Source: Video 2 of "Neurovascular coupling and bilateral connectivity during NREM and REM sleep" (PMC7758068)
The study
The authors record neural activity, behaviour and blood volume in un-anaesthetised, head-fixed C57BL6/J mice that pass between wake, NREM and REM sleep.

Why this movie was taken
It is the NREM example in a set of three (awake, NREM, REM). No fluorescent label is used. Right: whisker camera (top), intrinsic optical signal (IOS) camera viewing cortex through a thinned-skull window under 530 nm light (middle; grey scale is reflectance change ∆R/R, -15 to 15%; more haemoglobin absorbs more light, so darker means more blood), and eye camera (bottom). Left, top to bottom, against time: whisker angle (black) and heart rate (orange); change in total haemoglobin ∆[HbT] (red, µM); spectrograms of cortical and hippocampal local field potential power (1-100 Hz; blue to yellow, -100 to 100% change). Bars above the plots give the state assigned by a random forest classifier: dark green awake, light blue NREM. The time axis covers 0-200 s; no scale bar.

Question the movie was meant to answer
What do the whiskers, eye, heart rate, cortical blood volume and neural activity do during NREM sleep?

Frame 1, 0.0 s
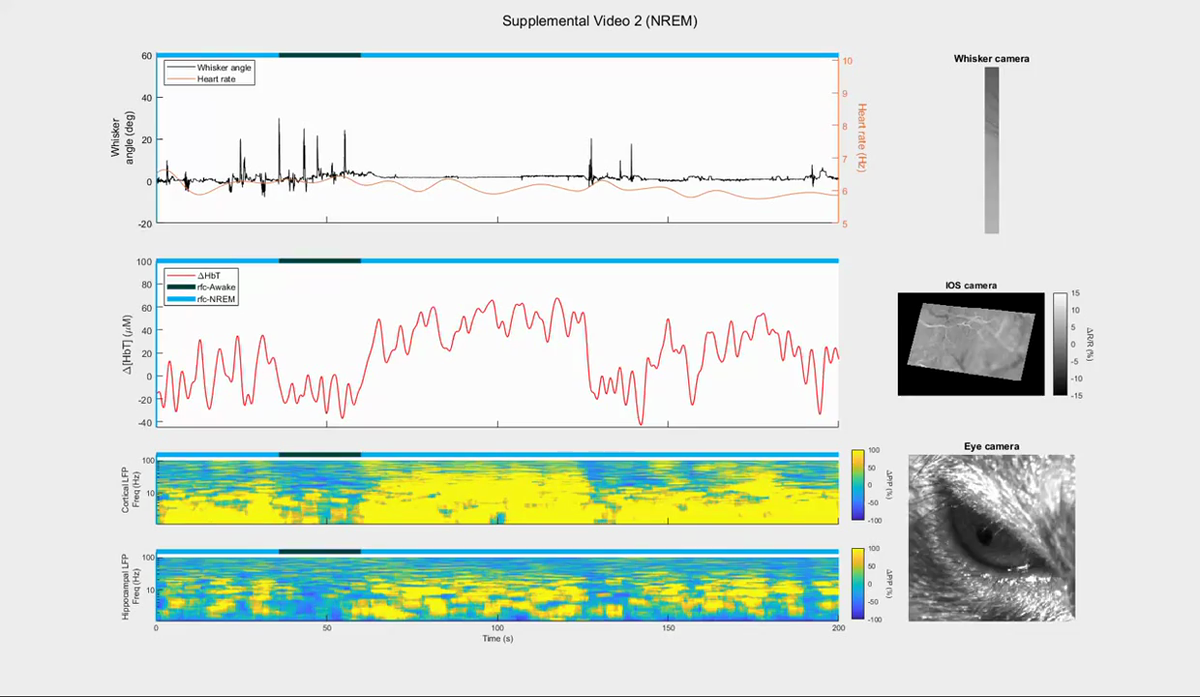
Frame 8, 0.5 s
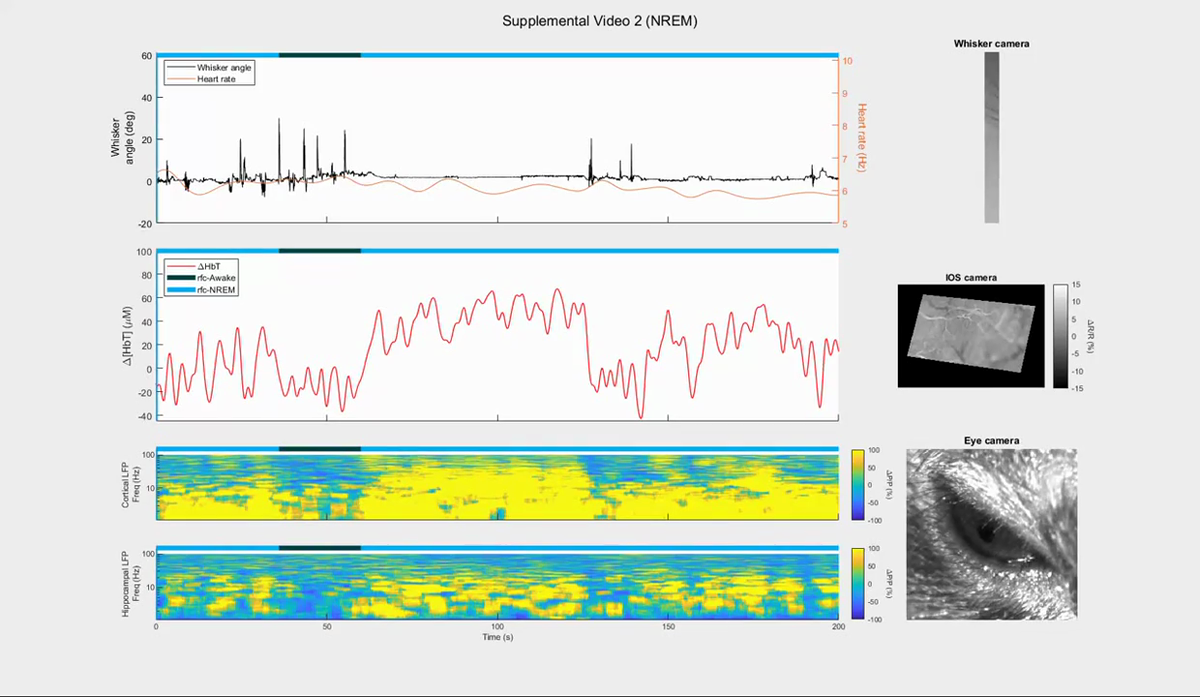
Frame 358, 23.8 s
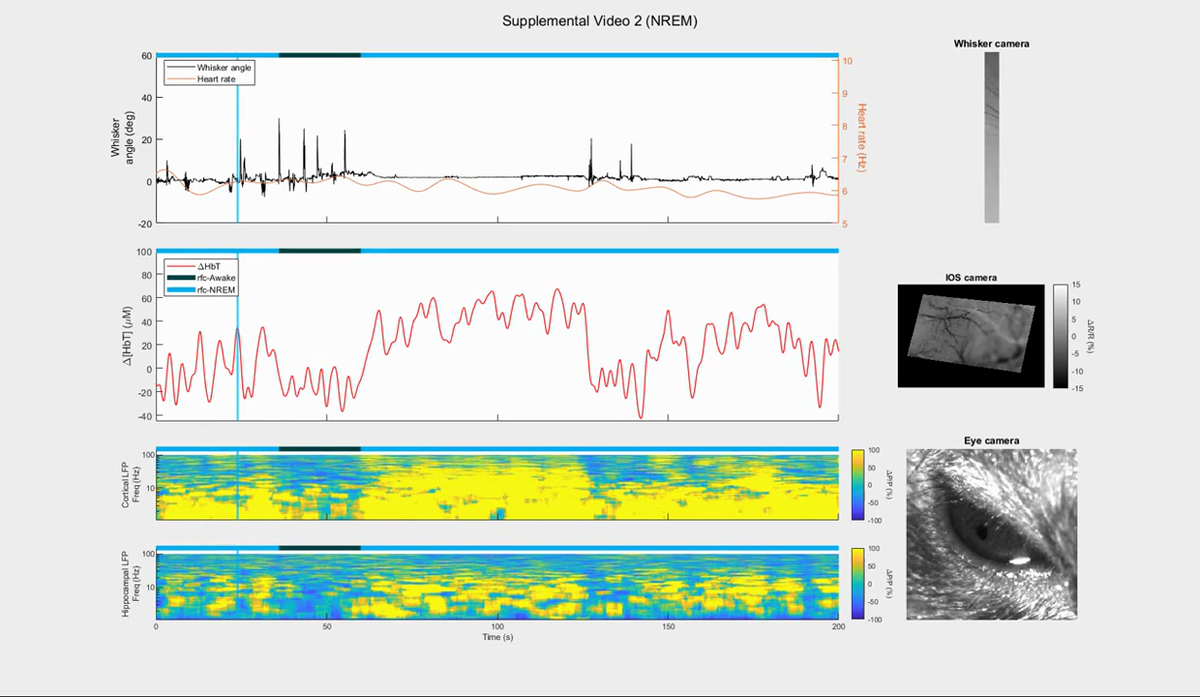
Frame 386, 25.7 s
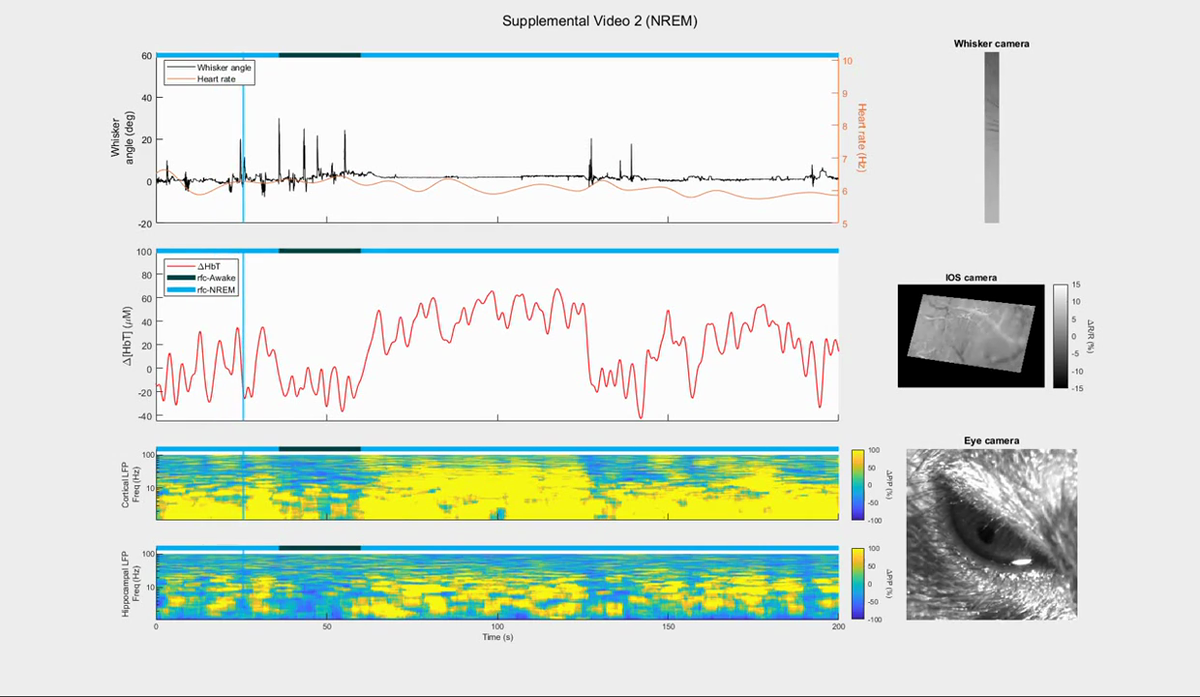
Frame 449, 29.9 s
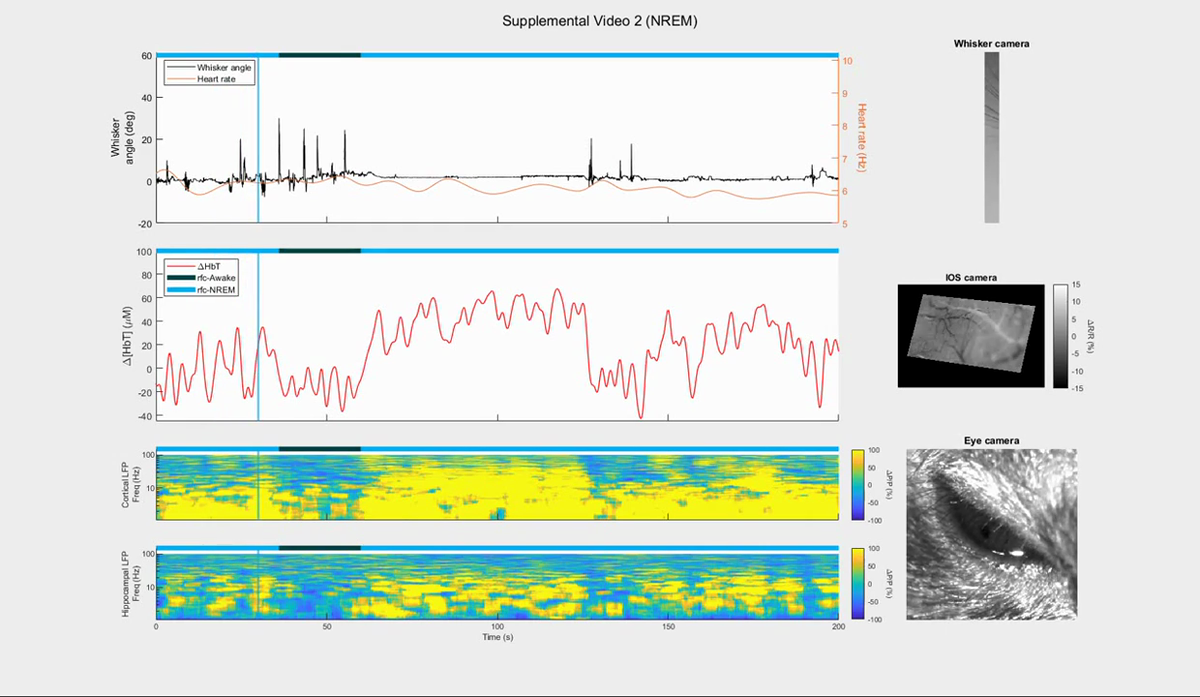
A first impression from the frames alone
The broad vessel follows its own slow time course, so its state at a given blood volume depends on history. Seen: the broad vessel brightens gradually through the waking bout and is brightest near 55 s. It stays pale at 65.9 s although the fine branches are already strongly dark. Its two margins darken in parallel from about 75-80 s. At 127.1 s total haemoglobin is back near zero, yet the margins are still dark, and they fade only by about 134-136 s. At similar haemoglobin near 36 s they are not dark. Known: veins change volume less and more slowly than arteries. Inference: a vein that distends under sustained inflow and recoils late, giving a slow venous memory of the preceding sleep depth. Paired margins with a paler core would fit a widening wall, but one line could instead be a parallel artery.

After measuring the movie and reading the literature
Brain vein fills and empties late in sleep
In one mouse passing between NREM sleep and brief arousals, a large surface vessel, probably a vein, darkened and paled about 6 to 15 seconds after the small arteries beside it, so its appearance at a given blood volume depended on what had just happened.

When a mouse falls asleep, cortical arteries widen within seconds and the cortex fills with blood. This movie shows what a large vessel downstream may do. Three limits come first: one animal, no flow direction or two-photon diameter to prove that the vessel is a vein that widens, and no pressure recording to explain why.

What is seen is solid in this movie. Relative to its surroundings the broad vessel is brightest late in the waking bout. At 66 s haemoglobin is +40 µM and the fine branches are dark (-8.1%), yet the vessel's margins are pale (+3.3/+2.2%); at 91 s, with the same haemoglobin, they are dark (-2.8/-4.2%). On arousal the sequence reverses: at 127 s haemoglobin is back to -8 µM but the margins remain dark until about 134-135 s. Half-filling and half-emptying come about 15 s and 6 s after the artery, and the loop against haemoglobin is three times larger than the artery's. The margins move together (r 0.98), so this is not image shift. A pixel map of lag, made without labels, separates a slow converging tree from fast branches.

How often? Of seven large haemoglobin steps across three movies, four show a clearly late vessel response, all in this movie; one in the REM movie is weak; two do not show it, including one here that ran the other way. The lag survives without flank subtraction and after detrending here. In the REM movie it depends on that processing, and in the awake movie whisking moves the margins in opposite directions, so it is not cleanly shown. No single time constant holds across movies.

The likeliest account is slow venous distension and recoil behind fast arteries. Paired dark edges with a paler core, a single branching trunk and an isosbestic wavelength support it. Arousal-linked pressure or venous tone may contribute, since emptying lags less than filling; flow-dependent scattering is not excluded. The first reader's "memory of sleep depth" goes beyond the data: prior blood volume would suffice.

The paper notes that veins contribute to the signal but gives no venous time course. Its maps show the vessel as a low-correlation band at 1-2 s lag, and its example traces and transition plots carry only regional haemoglobin or arterioles. The nearest paper I opened did not detect sleep-related dynamics in venules. Slow veins are familiar physiology, recalled rather than read; what is new is a sleep-wake loop in one large pial trunk.

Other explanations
1. Image displacement: about 3% as the main cause in NREM. Opposite margin signs are predicted; correlation is 0.98 in the main movie and 0.96 in Video 3. The test does detect displacement in awake Video 1 (0.16).

2. One margin is a parallel artery: about 3%. Both margins are slow, half-fill together, and one trunk is seen.

3. Flank subtraction or drift: about 5% for the main movie. The lag survives both no subtraction (0.91 against 0.78) and detrending (0.88 against 0.38). In Video 3 and Video 1 this rival is not excluded: detrending removes or weakens the lag.

4. Active venoconstriction or pressure change on arousal: about 30% as a contributor. For: emptying lags 6 s, filling 7-15 s, and the vein brightens through waking while HbT stays low. Against: HbT alone with a lag explains 87-88% of margin variance. Pressure was not measured.

5. Haematocrit or flow-dependent scattering rather than width: about 10%. One wavelength cannot exclude it; edge-weighted darkening favours widening.

6. Display clipping: the trunk is near the ceiling around 55 s, so that peak is underestimated. In Video 3, 20 sampled frames have the vein below -14%, near the floor, so its darkest phase is unreliable.

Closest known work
Nearest opened: PMC9941497 (passages read), two-photon imaging of naturally sleeping mice. Same: vessel size across NREM, REM and awakening. Differs: state-linked dynamics in arteries and arterioles, "not detected in venules". Left as new: a lag and hysteresis in a large surface trunk, which that result neither reports nor, in the passages read, tests.

PMC11931294 (passages read): large draining veins during locomotion lose HbT early and rise above baseline late. Same: a large vein with its own time course. Differs: awake, early decrease, no sleep or hysteresis.

PMC8270975 (opened): no venous passage found.

PMC3100929 (not in the open collection): recalled from memory as slow venous dilation during long stimulation. Delayed-compliance models and Huo 2015 are also recalled, not read. Leads only.

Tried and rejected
Rejected for the main movie: displacement, parallel artery, duplicated frames, trace timing error, flank subtraction or drift as sole cause. Free exponential fits to emptying were unusable (tau 22-836 s, endpoints outside the data) and replaced by half-crossings. Withdrawn from my first version: that awake Video 1 shows the same memory after whisking. At 176-180 s HbT was still 13.7 µM and tissue -1.65, so the residue (-0.9/-1.6) is not clearly a lag. The claim of recurrence in both other movies is also withdrawn. Simple peak cross-correlation with HbT was weak for Video 3 margins (0.25 and 0.19). The awake tau map follows a regional gradient.

